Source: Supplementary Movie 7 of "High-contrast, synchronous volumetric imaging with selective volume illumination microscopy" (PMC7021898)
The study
The authors build a light-field microscope, which records a whole volume in one camera snapshot and reconstructs it in 3D by computation. They compare lighting only the volume of interest (selective volume illumination, SVIM) with conventional wide-field illumination, in live zebrafish larvae and in squid with bacteria.

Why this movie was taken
It appears to belong to the beating-heart test. The caption gives only the movie number, so this is inferred from the text, file order and frames. The sample is probably a live, anaesthetised 5-day-old zebrafish larva in agarose, with blood cells labelled by gata1:dsRed (shown in grey); larvae were chosen so that fewer blood cells fluoresce. The two panels are unlabelled; they are probably the two illumination modes, but which is which is not stated. They may be separate recordings, so individual cells need not match. Heart volumes were recorded at 90 per second; the printed clock runs from 0 to 533 msec. Scale bar length is not stated. A faint grid can come from the reconstruction.

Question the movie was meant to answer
How do images of moving blood cells in the beating heart compare between the two illumination modes?

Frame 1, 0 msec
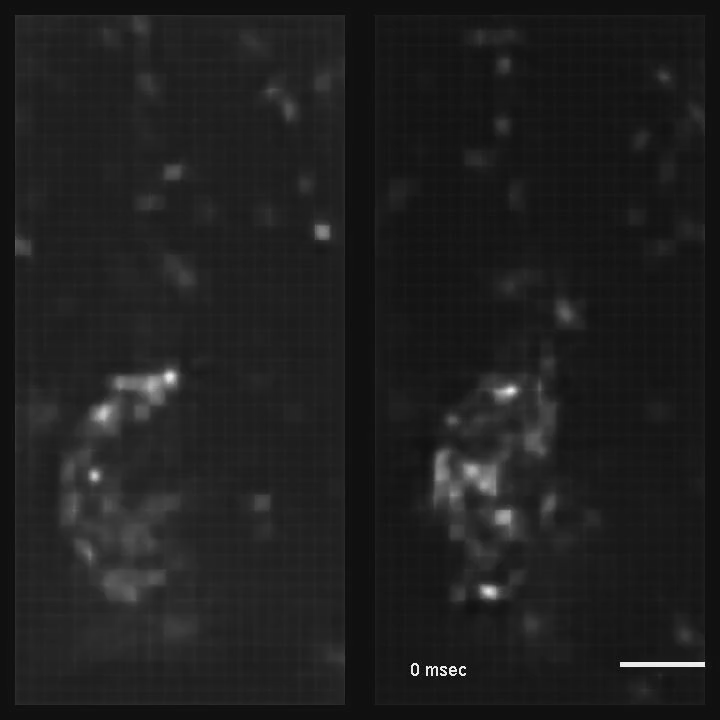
The larval zebrafish heart is a two-chambered pump: the atrium receives venous blood and passes it to the ventricle, which ejects it through the bulbus arteriosus toward the gills and body, with valves limiting backflow. Published rates at early stages are roughly two to three and a half beats a second, depending on temperature (PMC8284633, PMC7005164), so this half-second record should span roughly one or two cycles. The gata1:dsRed reporter marks red blood cells and their precursors. Heart muscle, endocardium and valves are unlabelled, so the cells act as tracers that reveal chambers only by where blood goes. The experiment asks how well each illumination mode separates these fast cells from background.

At this moment labelled blood is pooled in what is probably the heart in both panels. In one, the cells form a curved band around a dim centre, probably following a chamber's inner contour, though sparse labelling could also leave that gap. In the other, they spread through a compact oval, some as distinct spots and some merged into patches where cells crowd or blur together. Of the isolated spots beyond the heart, some are probably cells in vessels, but others may be stationary. A single frame cannot give flow direction, chamber identity or beat phase, and the two patterns may reflect different phases or recordings. The second panel has a darker background, so its dim cells stand out more.

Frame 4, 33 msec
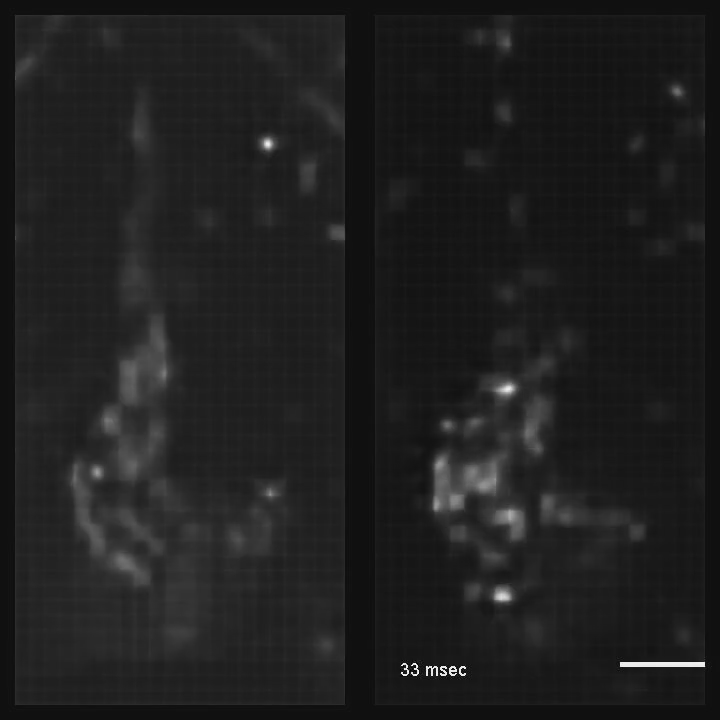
The chamber in the first panel is probably a ventricle in early systole, ejecting blood into the outflow tract. Over 33 msec a faint streak of labelled cells leaves its tip and lengthens stepwise away from it, probably through the bulbus arteriosus into the ventral aorta, with fast cells smearing during each exposure. Meanwhile the outer band of cells draws inward and labelled blood fills much of the dim upper centre, as expected if contracting muscle is shrinking the cavity. One bright cell near the wall barely moves, so flow there may be slow. Faint signal also gathers to the side, possibly blood entering the atrium, which refills during ventricular systole.

In the second panel, most cells in the oval nearly hold their places, while a row of signal extends sideways from it. That could be blood moving through or into the atrium, but its direction is unclear. The two panels are at different beat phases, yet some resting spots, such as one beyond the ventricle opposite the outlet, lie in matching places in both. They are therefore probably separate recordings of the same heart; "first" and "second" heart below simply mean the two panels.

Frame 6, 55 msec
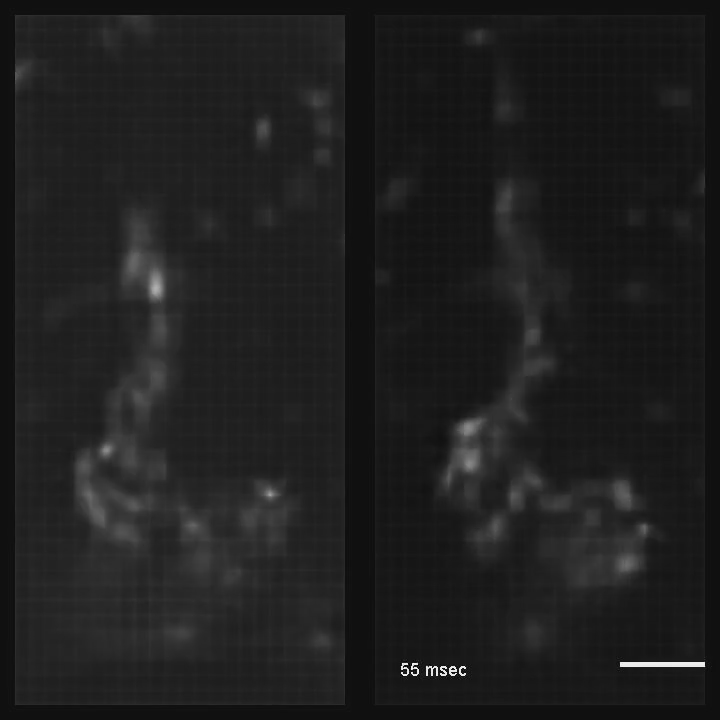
The second heart now ejects: its ventricle shortens and drives blood into the outflow tract while its atrium fills. Faint signal already rises beyond the outlet at 44 msec, so ejection starts about then. By 55 msec the cells sit in a smaller cluster, signal has withdrawn from the tip opposite the outlet, and a narrow stream runs from the outlet toward the ventral aorta. Beside it, the earlier sideways row has become a broad pool, supporting its reading as atrium. All this falls in one 11-msec step, whereas the first heart needed about 45 msec to draw its far tip in by a similar amount. Arterial cells and the atrium also jump in that step, so this panel probably skips several volumes here; the apparent speed should not be read as a sudden contraction.

The first ventricle is further along. Its outer band draws in further and the wall-side cell shifts toward the outlet. The distal streak moves on and vanishes, while a bright cell nearer the heart advances less from 44 to 55 msec, perhaps because flow is slower within the wider bulbus.

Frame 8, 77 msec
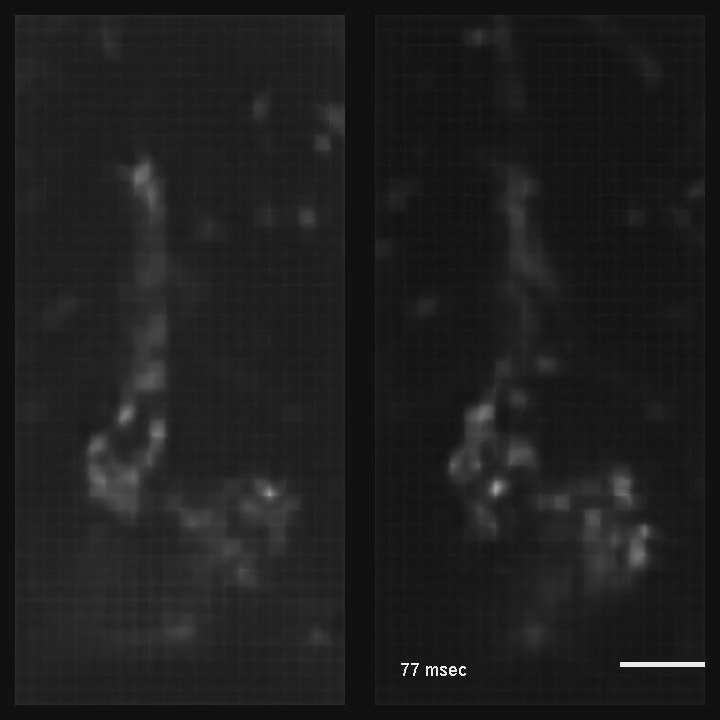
The first ventricle is still in systole and pushing blood into the arterial outlet. The bright cell that had lagged in the outflow tract smears into a long streak by 66 msec, and signal reaches well along the vessel by 77 msec. If this is the same cell, its lag was brief rather than steady slow flow in the bulbus. The wall-side cell moves further toward the outlet, and the remaining blood draws into a small ring, consistent with continued shortening. A faint sideways band beside the outflow at 66 msec may be blood entering an arterial branch.

The second ventricle also narrows, but its outflow is uneven: the stream at its neck thins at 66 msec, then separate cells reappear there. Sparse labelling could cause this gap, so it does not show valve closure. One spot beside the neck stays put while blood passes, so it is not carried in the stream. A bright ventricular cell advances toward the outlet from 66 to 77 msec, as expected if the chamber is still shortening. The probable atrium keeps filling, now with more distinct cells, perhaps because inflow is slowing and cells smear less.

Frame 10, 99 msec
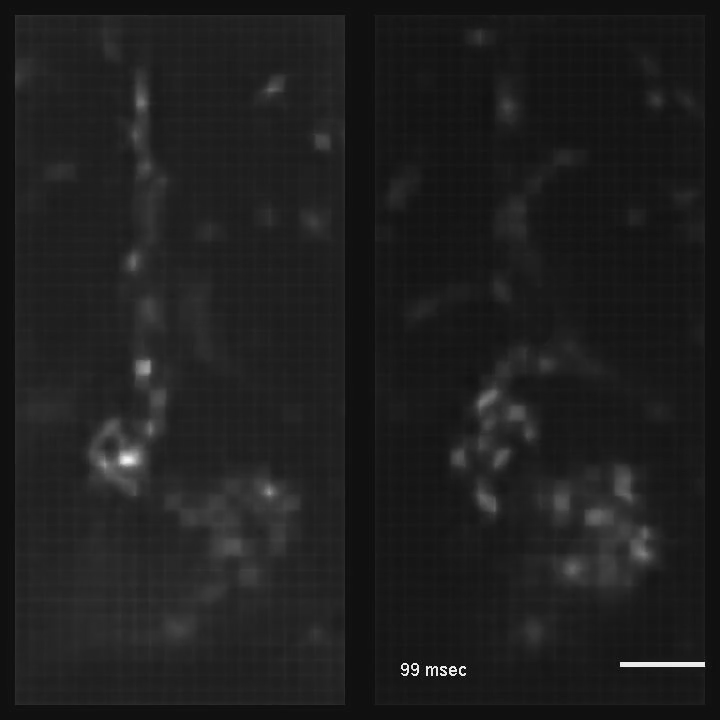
Both ventricles are probably nearing the end of systole, ejecting more slowly while the atria gather blood for the next filling. In the first, remaining cells tighten into a small ring, and the outflow signal breaks from a continuous smear into separate cells by 99 msec, as expected when cells travel less far per exposure. What is probably the wall-side cell steps up to the outlet, while the leading signal advances farther along the ventral aorta. A bright cell in the ventricle barely moves from 88 to 99 msec, so some blood probably stays behind as end-systolic volume.

In the second heart, ventricular cells also sharpen into spots and the outflow stream fades. By 99 msec, faint arcs diverge from the vessel, which supports arterial branches, probably pharyngeal arch arteries. Its atrium gains a distinct cell at its margin, suggesting continued venous filling, although movement into focus is also possible. Neither atrium visibly empties, so atrial systole has not clearly begun.

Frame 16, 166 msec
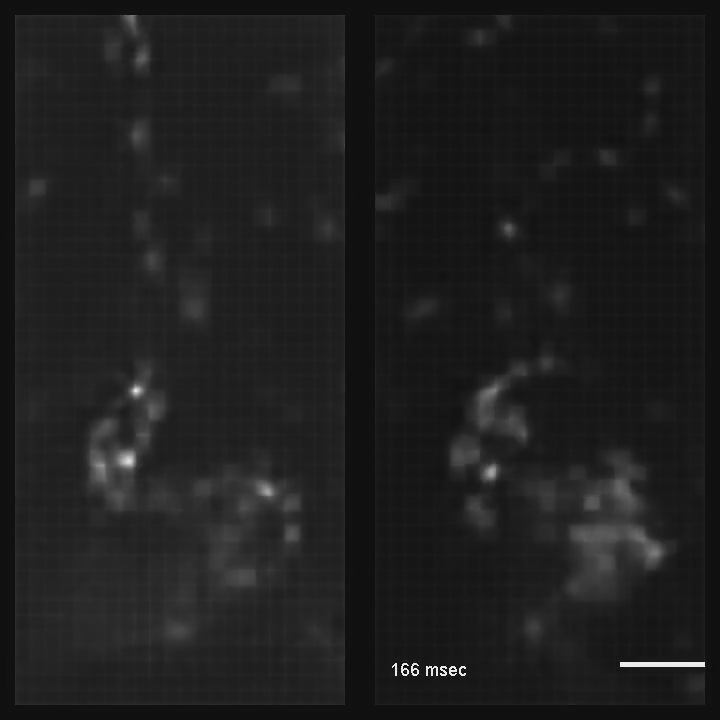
Both hearts appear to have entered the pause between ejection and ventricular refilling: the ventricles relax while the atria keep blood in reserve. In the first, the tight ring of cells loosens and lengthens, mainly away from the outlet, probably as the muscle relaxes. A bright cell appears nearer the ventricle at 122 msec, just as one farther out disappears, then stays at the neck. If they are the same cell, it slipped back slightly, as brief reflux before outlet-valve closure could cause, but sparse labelling leaves this open.

Beyond the neck, cells thin out and creep distally, and one turns off beside the main vessel, supporting a side branch. This slow run-off fits elastic recoil of the bulbus, known to sustain flow between beats (PMC8596013).

The second ventricle's cells barely shift, and its arterial stream thins to isolated cells. Its atrium becomes a denser, more merged pool, suggesting continued venous filling. Neither atrium clearly discharges into its ventricle, so atrial systole is probably still to come.

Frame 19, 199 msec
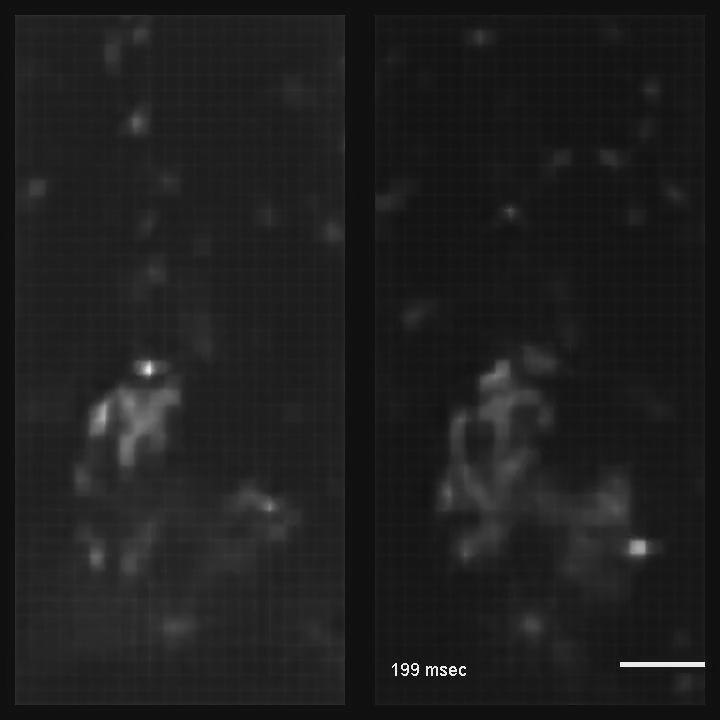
Atrial systole has now begun in both hearts: the atria probably contract, pushing blood through the atrioventricular canal into relaxed ventricles. Little moves until 177 msec, when a faint streak joins the first heart's atrium to the base of its ventricle. Over the next 22 msec its atrial pool dims and draws in, while the ventricular cells spread and new ones appear at the end opposite the outlet. In the second heart, a band of blood bridges the chambers at 188 msec, then the ventricle widens and fills as the atrium shrinks. Atrial shrinkage favours active contraction over passive filling alone, though smearing of fast cells may add to the dimming.

The bright cell at the first heart's neck shifts only slightly outward, perhaps carried by the expanding ventricle. Arterial cells merely creep distally, so incoming blood is apparently being stored rather than ejected, consistent with a closed outlet valve.

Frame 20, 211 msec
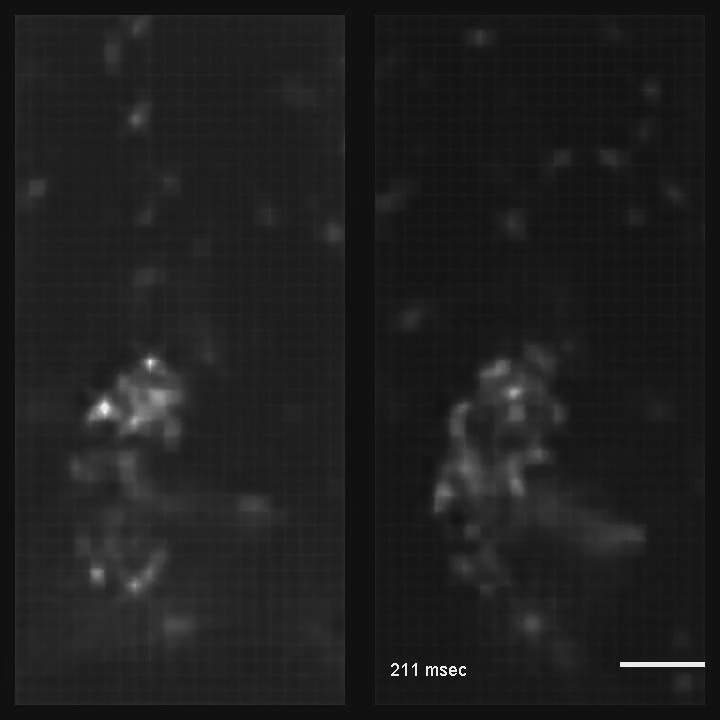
Late atrial systole is nearly emptying the atria and topping up both ventricles. In the second heart, the broad atrial pool narrows within one frame to a faint, tapering streak aimed at the ventricle. The bright cell at its margin is no longer distinguishable; it may have been swept into the streak, but one step is too coarse to follow it. The first heart's atrial remnant also dims and draws toward the canal, where a weak trail still meets the ventricle.

Both ventricles receive this blood by stretching away from the outlet: the cells at that end sit farther out, and in the first heart they form a cup, probably following the cavity's inner wall. Smears in the second ventricle resolve into separate spots, suggesting the incoming blood slows as it spreads through the wider chamber.

The first heart's neck cell and the arterial cells barely shift, and no outflow stream appears, so ventricular ejection has not visibly restarted.

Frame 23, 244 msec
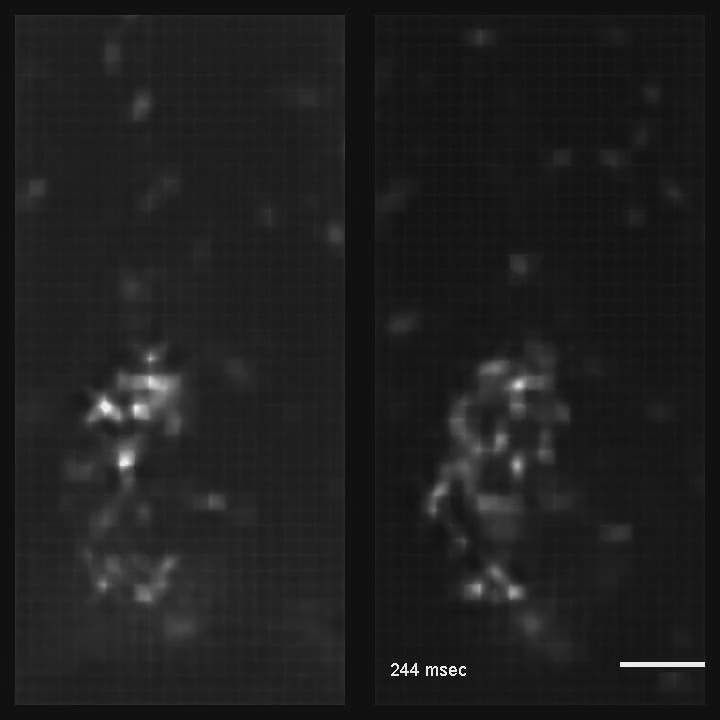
Both hearts have reached end-diastole: atrial emptying is over and the filled ventricles sit almost still before their next contraction. In the second heart, the streak from the atrium breaks up by 222 msec, leaving a faint trace near the canal and a weak cell on the atrial side. Ventricular cells spread and sharpen into spots, with those opposite the outlet reaching farther out, then nearly hold their places through 244 msec. The gaps between them may be unlabelled blood or muscle ridges (trabeculae). The pause fits the known conduction delay at the atrioventricular canal, which gives the ventricle time to fill before it fires.

In the first heart, a lagging atrial cell advances toward the canal by 233 msec, then shifts slightly back, perhaps as the atrium begins relaxing. A bright cell appears mid-ventricle by 222 msec and stays there.

Beyond the second heart's outlet, one cell drifts steadily toward the ventricle. This is probably slow backflow within the bulbus, though it may lie in another vessel. It does not enter the ventricle, so valve leakage is not shown.

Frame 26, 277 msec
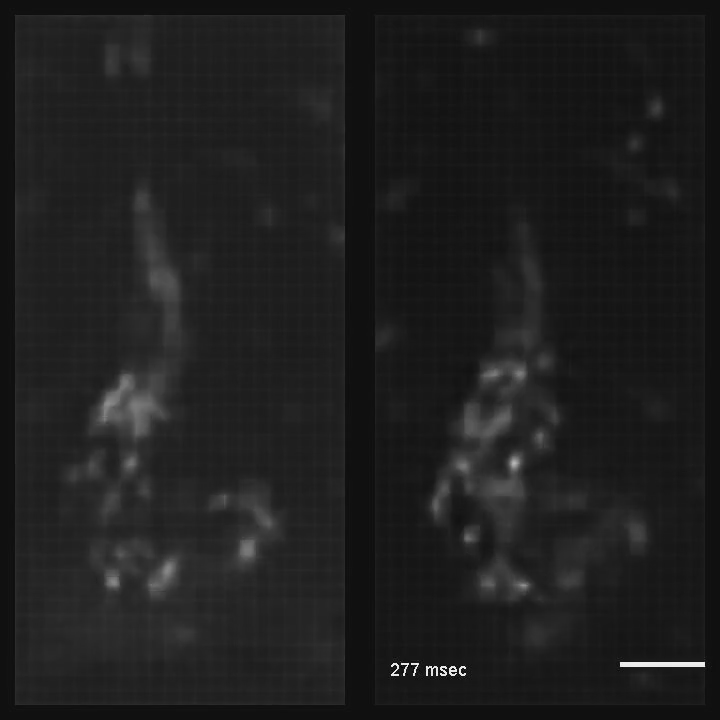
Both ventricles have begun their next systole, with blood pressure opening the outlet valves while the atria refill. In the first heart, relaxation of the atrium probably comes first: faint atrial blood returns by 255 msec, while the ventricular cells barely move. By 266 msec the cells nearest its outlet smear together and surge out, forming a long arterial streak by 277 msec. A cell far along the vessel also jumps outward at 266 msec, as expected when pressure pushes the whole blood column. Cells opposite the outlet shift little, so ejection first draws on blood near the exit.

The second heart follows almost in step. Its atrial blood also returns by 255 msec, as a faint oblique band, and faint outflow appears at 266 msec, becoming a stream by 277 msec. The cell drifting back toward its ventricle is lost as outflow begins.

The first heart's ejection onsets recur after about 255 msec, close to four beats a second, which is faster than the average of 197 a minute reported for zebrafish embryos at 28 °C (PMC7005164). The second's interval is only about 222 msec, probably because volumes are missing at its 44-to-55-msec jump, so it does not show a faster beat.

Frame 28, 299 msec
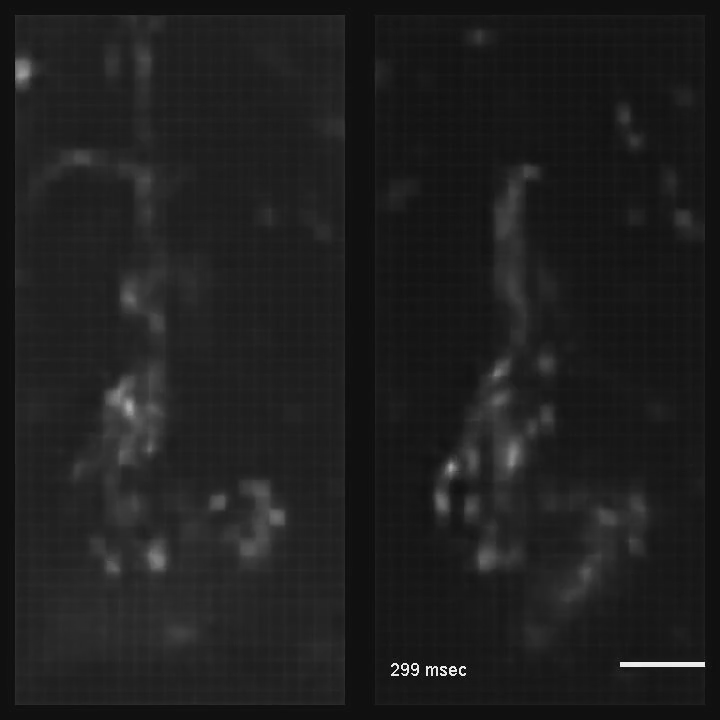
Both hearts are in mid-systole: the ventricles drive blood into the arterial tree while the atria refill. In the first heart, mid-ventricular cells smear along the axis toward the outlet at 288 msec. By 299 msec the cells opposite the outlet are also drawing inward, so shortening now reaches blood far from the exit. The arterial streak divides, one part continuing along the probable ventral aorta and the other curving into a side vessel. This strongly supports the earlier arterial-branch reading, probably a pharyngeal arch artery. Nearer the heart, the stream already breaks into separate cells, perhaps because flow is slowing or labelled cells are sparse.

The second ventricle narrows around its cells as its outflow lengthens and bends sideways at the tip, perhaps entering a branch. Its atrial blood strengthens into an oblique band from beside the ventricle's far end to the atrial margin. This may reveal venous inflow through the sinus venosus, a route faintly outlined since 255 msec, though its direction cannot be traced. The first atrium's cells nearly hold their places.

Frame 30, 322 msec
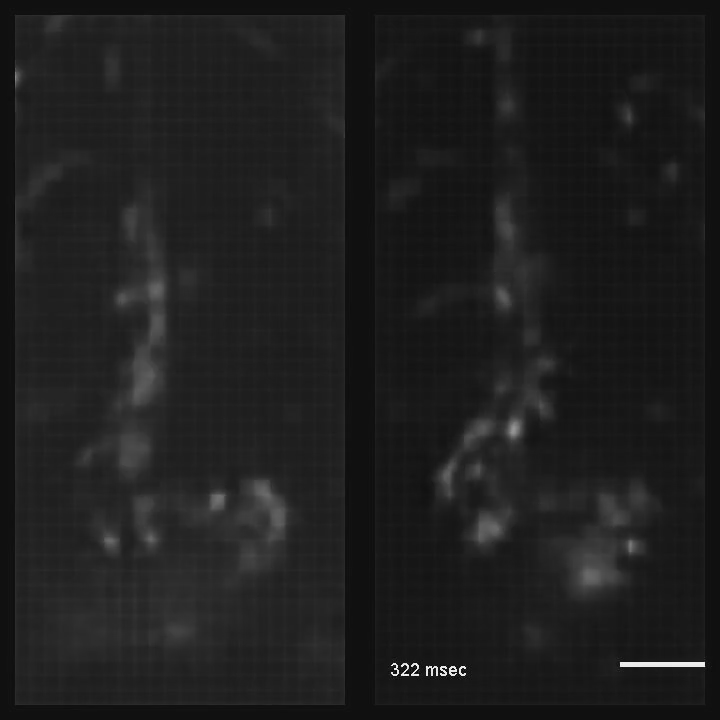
Both ventricles are late in their main ejection: they keep shortening while the blood already expelled spreads through the arteries. In the first heart, the crowded mid-ventricular cells smear along the axis by 311 msec, then thin into a column through the outlet as cells opposite it draw inward. The arch-branch streak moves outward and fades while the main vessel beyond it loses signal, so the first labelled bolus has largely passed, though blood still follows from the ventricle.

The second heart's arterial front advances over both steps, reaching far along the probable ventral aorta by 322 msec. Its streak then breaks into spots, probably as flow slows or labelled cells become sparse, while faint side arcs suggest branch arteries. Ventricular cells gather into a smaller ring around a dim centre.

Its oblique atrial band shortens and collects into a broad, brighter pool, supporting venous inflow, though out-of-focus motion could contribute. The first atrium's cells merge but hardly shift while its labelled blood also increases, so it is still filling.

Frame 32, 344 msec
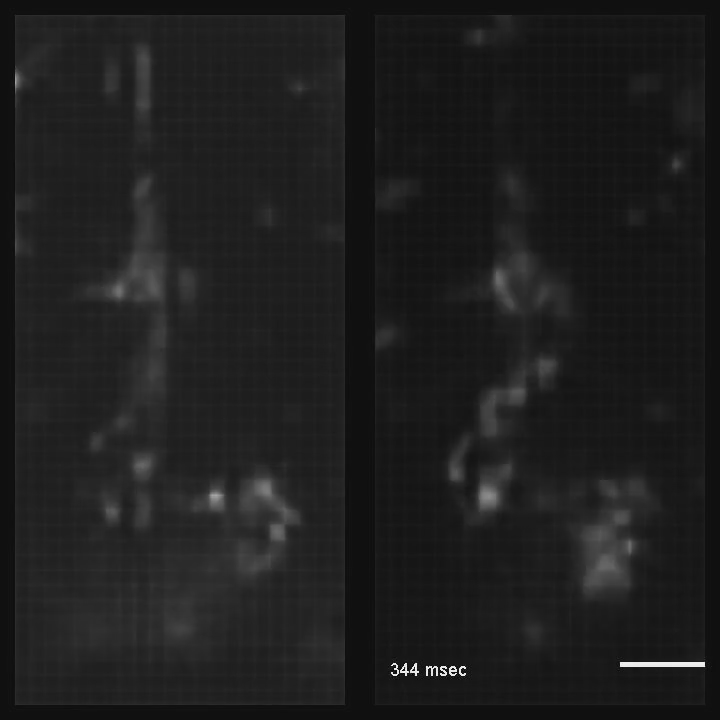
Both ventricles are completing ejection, and their arterial trees are now dividing the expelled blood. In the first heart, the remaining column smears into a continuous stream at 333 msec, its tip advancing along the probable ventral aorta. By 344 msec it splits: one streak runs far along the main vessel, another turns sideways at a branch point nearer the heart, and signal strengthens on the opposite side, perhaps in a paired arch artery. The 299-msec bolus turned off farther along, whereas the faint band at 66 msec lay at this nearer level, so at least two successive branches leave the vessel. The stream behind it thins, while cells opposite the outlet still draw inward steadily.

The second ventricle narrows to a crooked file of cells. Its bright far-end cell moves less in the second step than in the first, suggesting that contraction is slowing. Arcs now spread to both sides of its outflow vessel as the distal artery dims, supporting branching there.

The first atrium is still gaining labelled blood, while the second's pool becomes more compact; neither clearly transfers blood to its ventricle.

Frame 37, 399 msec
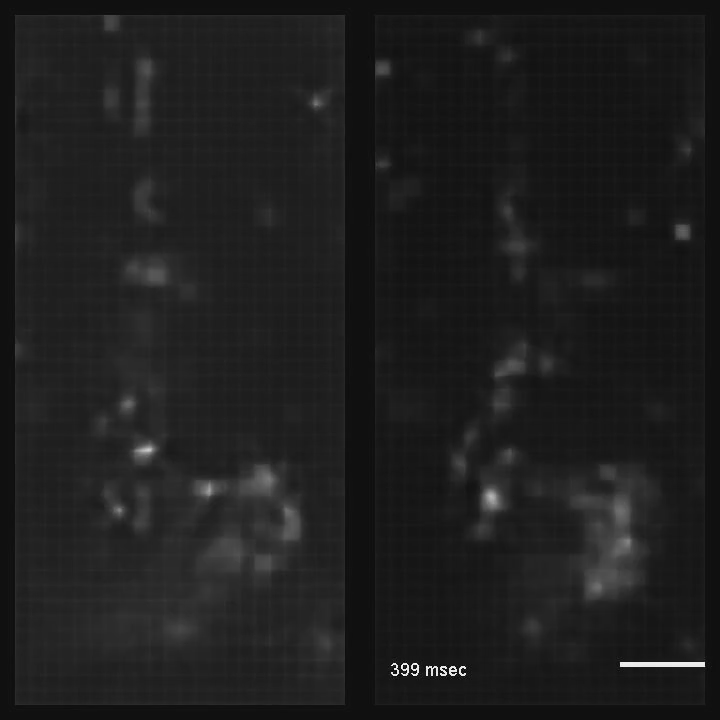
Both hearts pass from the end of systole into early ventricular relaxation, while their atria keep filling for the next beat. In the second heart, ejection continues through 355 msec: cells smear through the outlet, and a faint oblique streak shifts away from the neck, perhaps in a side vessel. The bright ventricular cell advances toward the outlet until about 366 msec, then drifts back from 377 to 399 msec. Cells in the outflow just beyond the ventricle slip back too, while those farther along creep outward. The relaxing ventricle probably pulls on this blood as the bulbus recoils, but valve reflux is not proven.

The first heart's last bolus moves along the main artery and arch branch, then breaks into slow, separate cells by 377 msec. A bright cell inside its ventricle stops advancing by 366 msec, about 245 msec after cells settled at the end of the last ejection, supporting a rate of about four per second.

New blood patches join the first atrium's edge, and the second's pool lengthens, consistent with venous filling. Neither yet visibly discharges.

